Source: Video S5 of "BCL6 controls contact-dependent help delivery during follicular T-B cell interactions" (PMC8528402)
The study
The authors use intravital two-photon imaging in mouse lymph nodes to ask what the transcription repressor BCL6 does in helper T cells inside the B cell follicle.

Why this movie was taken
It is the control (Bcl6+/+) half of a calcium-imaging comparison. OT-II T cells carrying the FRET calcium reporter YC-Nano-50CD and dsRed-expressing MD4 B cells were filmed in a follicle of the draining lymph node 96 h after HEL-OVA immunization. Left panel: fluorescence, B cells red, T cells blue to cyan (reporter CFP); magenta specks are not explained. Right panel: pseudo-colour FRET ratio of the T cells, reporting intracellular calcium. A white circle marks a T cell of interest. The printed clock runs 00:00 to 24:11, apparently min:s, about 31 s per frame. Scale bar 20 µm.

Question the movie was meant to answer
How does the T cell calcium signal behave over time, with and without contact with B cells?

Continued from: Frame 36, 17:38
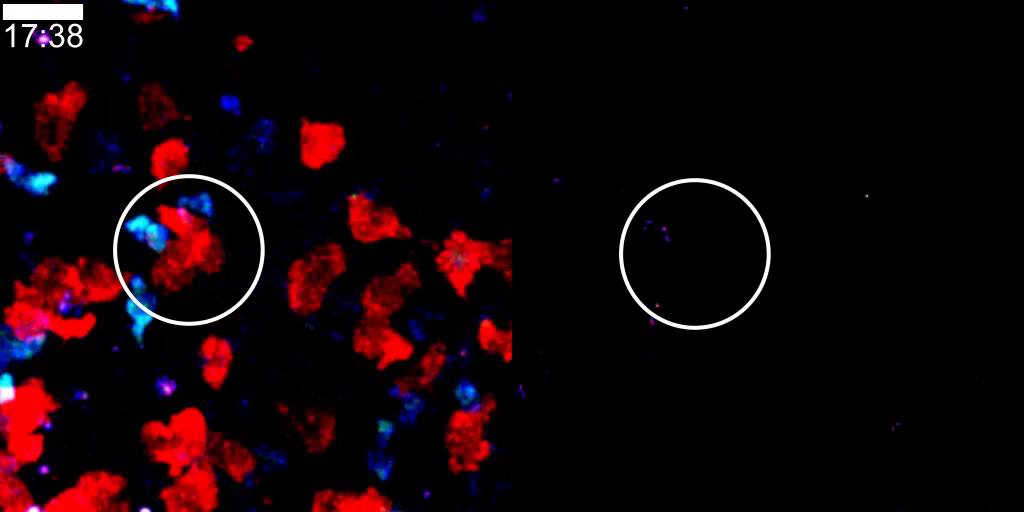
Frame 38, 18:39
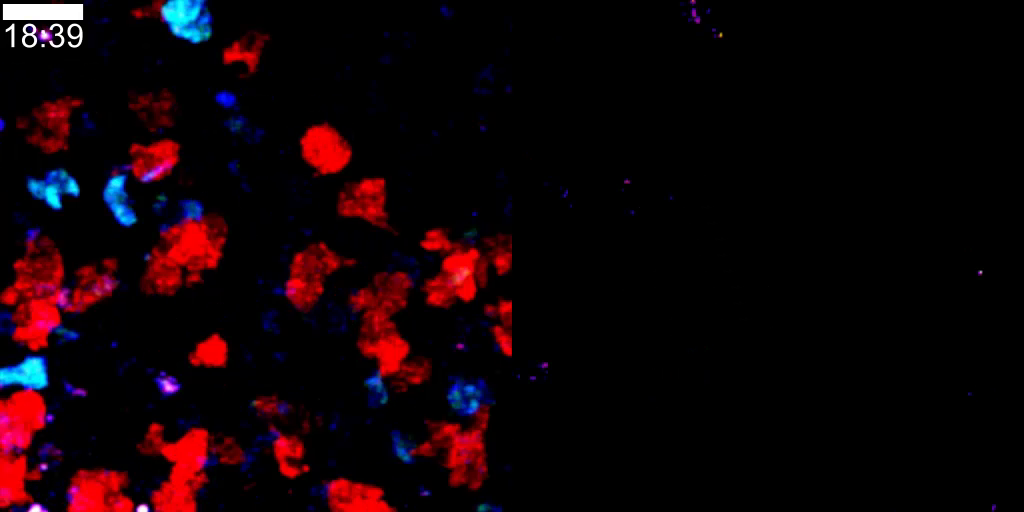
The circled helper T cell has ended its long stay on B cells and resumed crawling. At 18:09 it had shifted off the B cell cluster, with only a tapered end still pointing across a gap of about 2 µm; by 18:39 it is a curved, elongated cell with a clear gap behind it. It moved about 10 µm in the minute, after shifting only 1-5 µm between most earlier notes. It had therefore stayed on B cells for roughly 13 minutes, mostly on the original pair and on the newcomer for the last minute and a half or so. Only flecks of ratio remain, and calcium had been fading since 16:38, before release. Loss of receptor triggering, removing a calcium-dependent stop signal, could explain this, but the deep lull at 15:07 did not end the engagement, so a longer lull or waning adhesion may be needed.

The dimmer T cell remains on the B cell cluster with almost no calcium signal. The T cell that was approaching from below slipped between B cells and is no longer visible, probably out of the imaged depth. A bright T cell entering at the top, touching a dim B cell, carries the clearest puncta.

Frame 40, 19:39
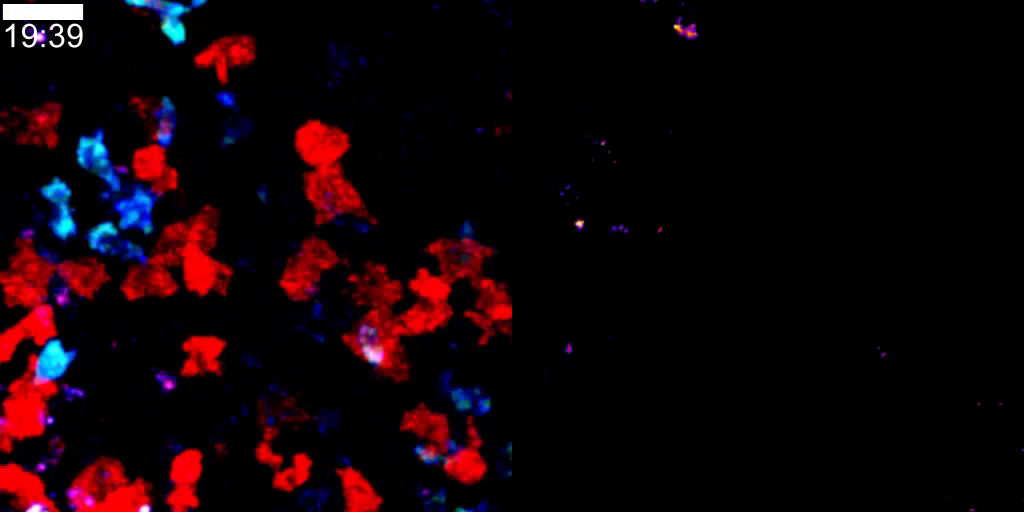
The circled helper T cell has most likely returned to fast crawling with low calcium after release. It is probably the cell that moves about 13 µm beyond its former partners in one minute, now with a tapering rear and only specks of ratio. That fits loss of a stop signal, but T cells crowd here, so its identity is uncertain. The dimmer T cell also seems to have left the B cell pair, while another has appeared beneath, reaching a faint extension towards it. Its few puncta lie away from the B cells, giving no clear recognition response.

The upper T cell touches a B cell with a thin protrusion at 19:09, carrying one punctum. By 19:39 the protrusion has withdrawn, yet its remaining lobe shows the strongest signal in view. Delayed store-operated entry after a brief touch could explain this, as could an unlabelled presenting cell. At far left, another T cell elongates with a bright punctum at one end and no clear labelled B cell contact. In contrast, a T cell on the right climbs onto B cells with barely any signal.

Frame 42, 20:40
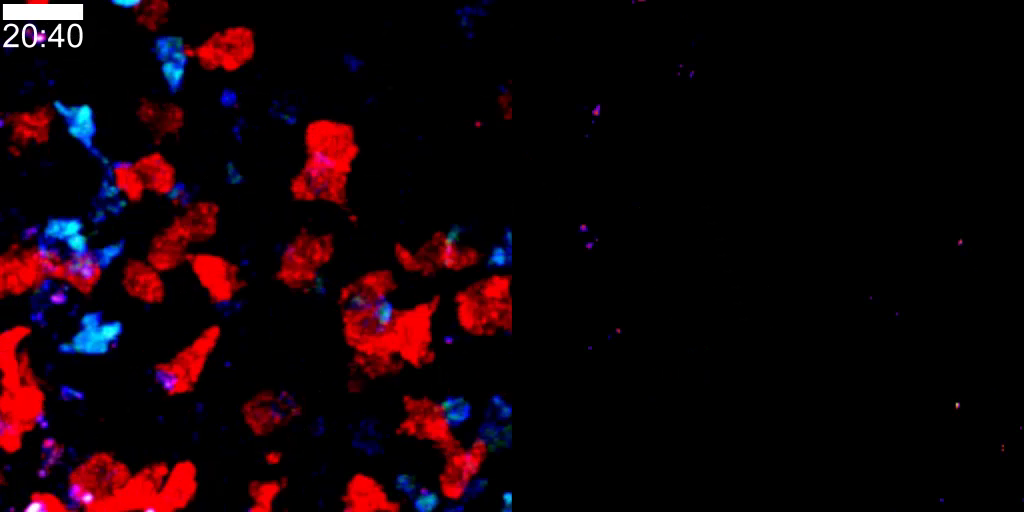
The helper T cells are back to scanning, and calcium is low across the whole population: no cell now shows a rise like the circled cell's long one. The far-left T cell lost its bright punctum within 30 s, making that another brief transient. It then crawled onto dim B cells, and by 20:40 modest puncta lie in its body and towards the B cell side, perhaps a first recognition response, though this is one time point.

Leaving a B cell looks much the same. The lower-left T cell slid off its B cells, moved about 11 µm and carries only specks. Another drew out a long thin tail, probably a uropod still adhering near a B cell, with one punctum in its body. The T cell on the right-hand B cells has stayed over a minute with only flecks, so contact alone is again not enough.

The upper T cell is leaving the imaged field, so how long its signal lasted cannot be judged. A different T cell crawled up and now touches a B cell there, with faint specks. The circled cell can no longer be identified securely.

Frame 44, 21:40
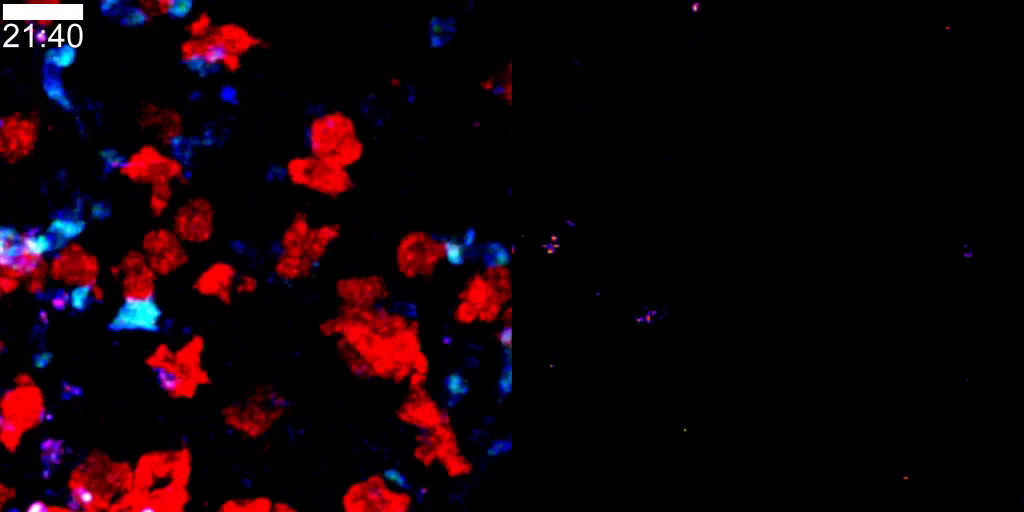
The helper T cells are starting new B cell encounters, with calcium rising modestly rather than as a sustained whole-cell response. The lower-left T cell crawled about 12 µm in the minute, tapering behind, then stopped its front squarely against a dim B cell and broadened behind it, as adhesion and actin remodelling could produce. Its scattered puncta were already present at 21:10, as its front was just reaching that B cell, and at 21:40 still lie in its body rather than at the interface. Carried-over signalling or very fast recognition could explain this.

At far left, the possible recognition response persists: puncta recur at 21:10 and cluster by 21:40 where T cells overlap B cells, although crowding and bleed-through leave the source uncertain. The long-tailed T cell drew away about 12 µm as its puncta faded. At the right, a T cell abutting a B cell flashed at its far end and then dimmed within 30 s. The T cell on the right-hand B cells is gone from view, so its contact may have ended or moved out of depth.

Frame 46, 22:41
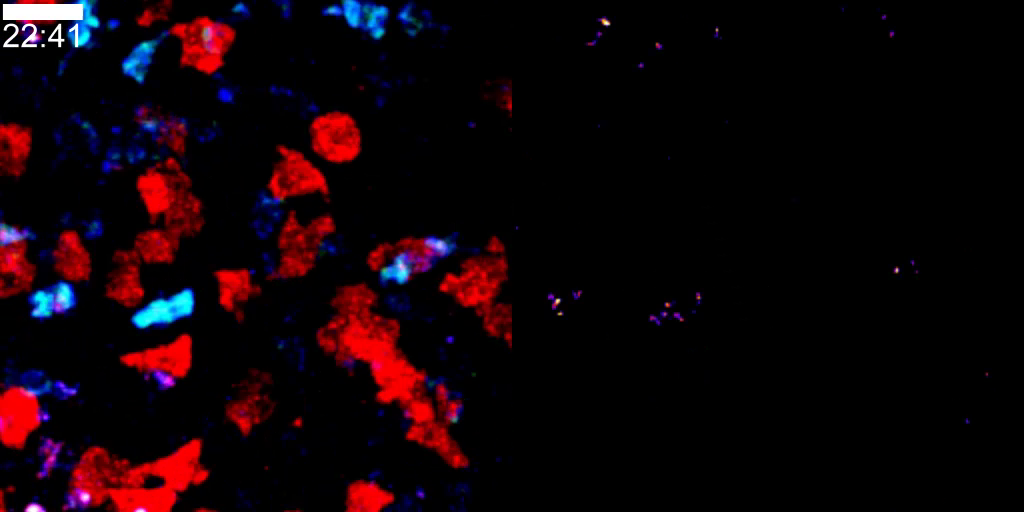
The lower-left helper T cell has turned its new B cell contact into another brief encounter, yet it leaves with calcium still raised. At 22:10 it kept its base on the dim B cell and pushed a process up that cell's flank. By 22:41 it has straightened into a bar and slid about 5 µm aside, leaving a narrow gap. Its puncta recur throughout, strongest at 22:10 on the edge away from the B cell, and by 22:41 they reach both ends. Continuing store-operated entry after a short touch would fit, though an unlabelled presenting cell is possible.

A neighbouring T cell rounded up beside another B cell, then probably moved about 9 µm away, also carrying puncta, though a magenta speck overlaps it. At far left, the possible recognition response has faded.

At the right, T cell lobes, perhaps from two cells, now flank one B cell with a punctum in one lobe. Several T cells near the top also show puncta, so the population-wide low has lifted slightly, without a sustained whole-cell rise.

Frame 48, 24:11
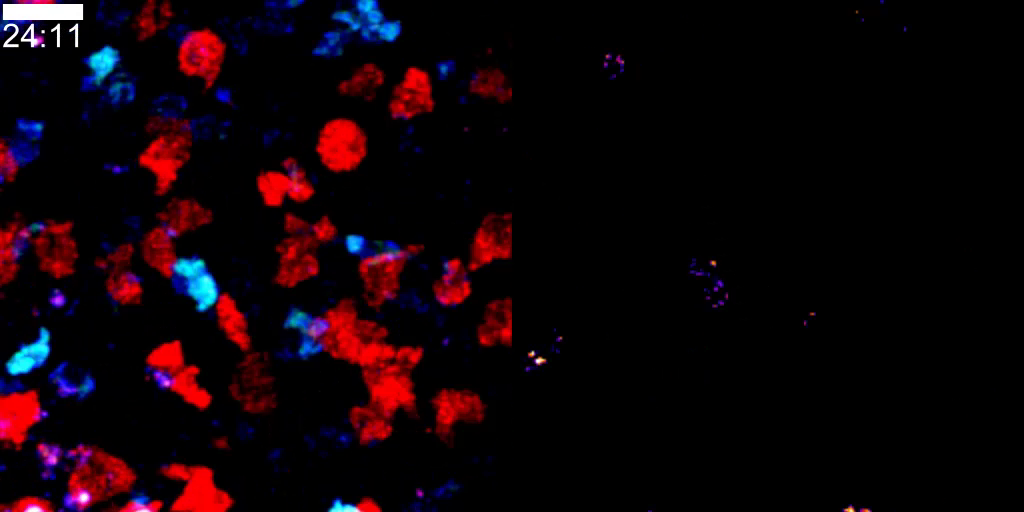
The lower-left helper T cell is keeping modest calcium activity going as it moves between B cells. By 23:11 it slid about 5 µm towards a small B cell, still about 2 µm short of it, and its puncta had already gathered in the leading half. By 24:11 it has wedged itself between that likely partner, now spindle-shaped, and a dim B cell at its other end. Weaker puncta now span its body, with one brighter spot near the dim B cell. Signal has recurred for about three minutes, including while no labelled B cell touched it, so entry probably outlasts each short contact, although its bright reporter aids detection and the last minute was sampled only at its end.

Its neighbour crawled about 14 µm, nearly lost signal at 23:11, then shows the strongest puncta in view without a labelled B cell touching it. Delayed entry, an unlabelled presenting cell or a cell-intrinsic transient could explain this.

At the right, the T cell flanking a B cell retains a process along it with no signal. Another T cell, newly in view against the large B cell group, has puncta on its far side.

The movie thus ends with calcium signalling intermittent and only loosely coupled to visible B cell contact.

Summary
OT-II helper T cells scan the follicle and stop at B cells that may display OVA peptide. In T cells generally, receptor engagement empties the ER store and opens STIM-Orai channels, which can raise calcium for minutes and help enforce stopping.

Until about 04:30 the T cells made brief contacts, crawling at roughly 11 µm/min with mostly small calcium puncta; the most persistent were in lower-left T cells on B cells (00:00–02:31). One T cell then stayed on B cells for about 13 minutes. It slowed first; calcium rose clearly at 07:34 and, though fluctuating, was evident at every time point to 14:37, about seven minutes. It dipped almost to baseline at 15:07, was returning by 15:37, pulsed at 16:08 as a new, brighter B cell pressed against it, then faded through 17:38. The T cell released by 18:09–18:39 and probably crawled off with low calcium at 19:39. Calcium was low across the population at 17:08–17:38 and again at 20:40, then modest puncta returned in T cells making or leaving short contacts until 24:11. Crowding and sampling every 30 s (60 s before the last frame) make cell identities less than certain.

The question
The movie answers partly. During contact, calcium can stay raised for about seven minutes (07:34–14:37, circled T cell), then fall near baseline without detachment (15:07, 17:38). Other T cells touched B cells with little or no signal (15:37, 20:40), one of them for about three and a half minutes with only small puncta (06:33–10:05). Away from labelled B cells, T cells mostly carried specks, but some showed short transients (03:01–04:02, 16:38), puncta recurring over a minute (10:05–11:05) or strong puncta (24:11). Contact therefore permits, but does not guarantee, elevation, and visible contact is not always needed. The strong, sustained response is one cell, unlabelled partners and out-of-plane contacts are invisible, and sparse puncta limit quantification. In the sister movie, circled T cells among B cells keep a dim ratio throughout, which fits the present movie being the Bcl6+/+ control; two movies with possibly different display noise cannot show what BCL6 does.

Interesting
1. The circled T cell slowed and spread before its clear calcium rise. Adhesion may hold the T cell long enough for receptor signals to accumulate. Confidence is low to moderate: one cell, with faint earlier puncta. Test by aligning many tracks to contact onset, and by acutely blocking LFA-1 or SLAM-family adhesion.

2. Calcium fell twice while this T cell stayed attached. The first lull lasted about one time point and signal recovered as a new B cell arrived; the second, a fade over more than a minute, preceded release. Adhesion may outlast receptor triggering, with release needing a longer lull or weakened adhesion, and a fresh partner may briefly restart signalling. Confidence is moderate for the uncoupling and low for the causes, since signal began returning before the new contact was visible. Test with faster volumetric imaging, MHC class II blockade during established contacts, and targeting of extra antigen to the B cells.

3. T cells brightened without a labelled B cell touching them, sometimes just after a touch (upper T cell, 13:36 and 19:39). This could be persisting store-operated entry, contact with unlabelled B cells, follicular dendritic cells or macrophages, or cell-intrinsic Orai1 activity: T cells in unimmunized lymph nodes show local transients of about 2 µm² and 2 s, and cell-wide ones, that persist in part under MHC blockade (PMC5747518). Confidence is moderate that the transients occur and low on their source; flickering noise could contribute. Test by labelling all antigen-presenting cells, using a calcium-insensitive FRET control, and comparing Orai inhibition, which should abolish all such signals, with MHC class II blockade, which should spare the intrinsic ones.

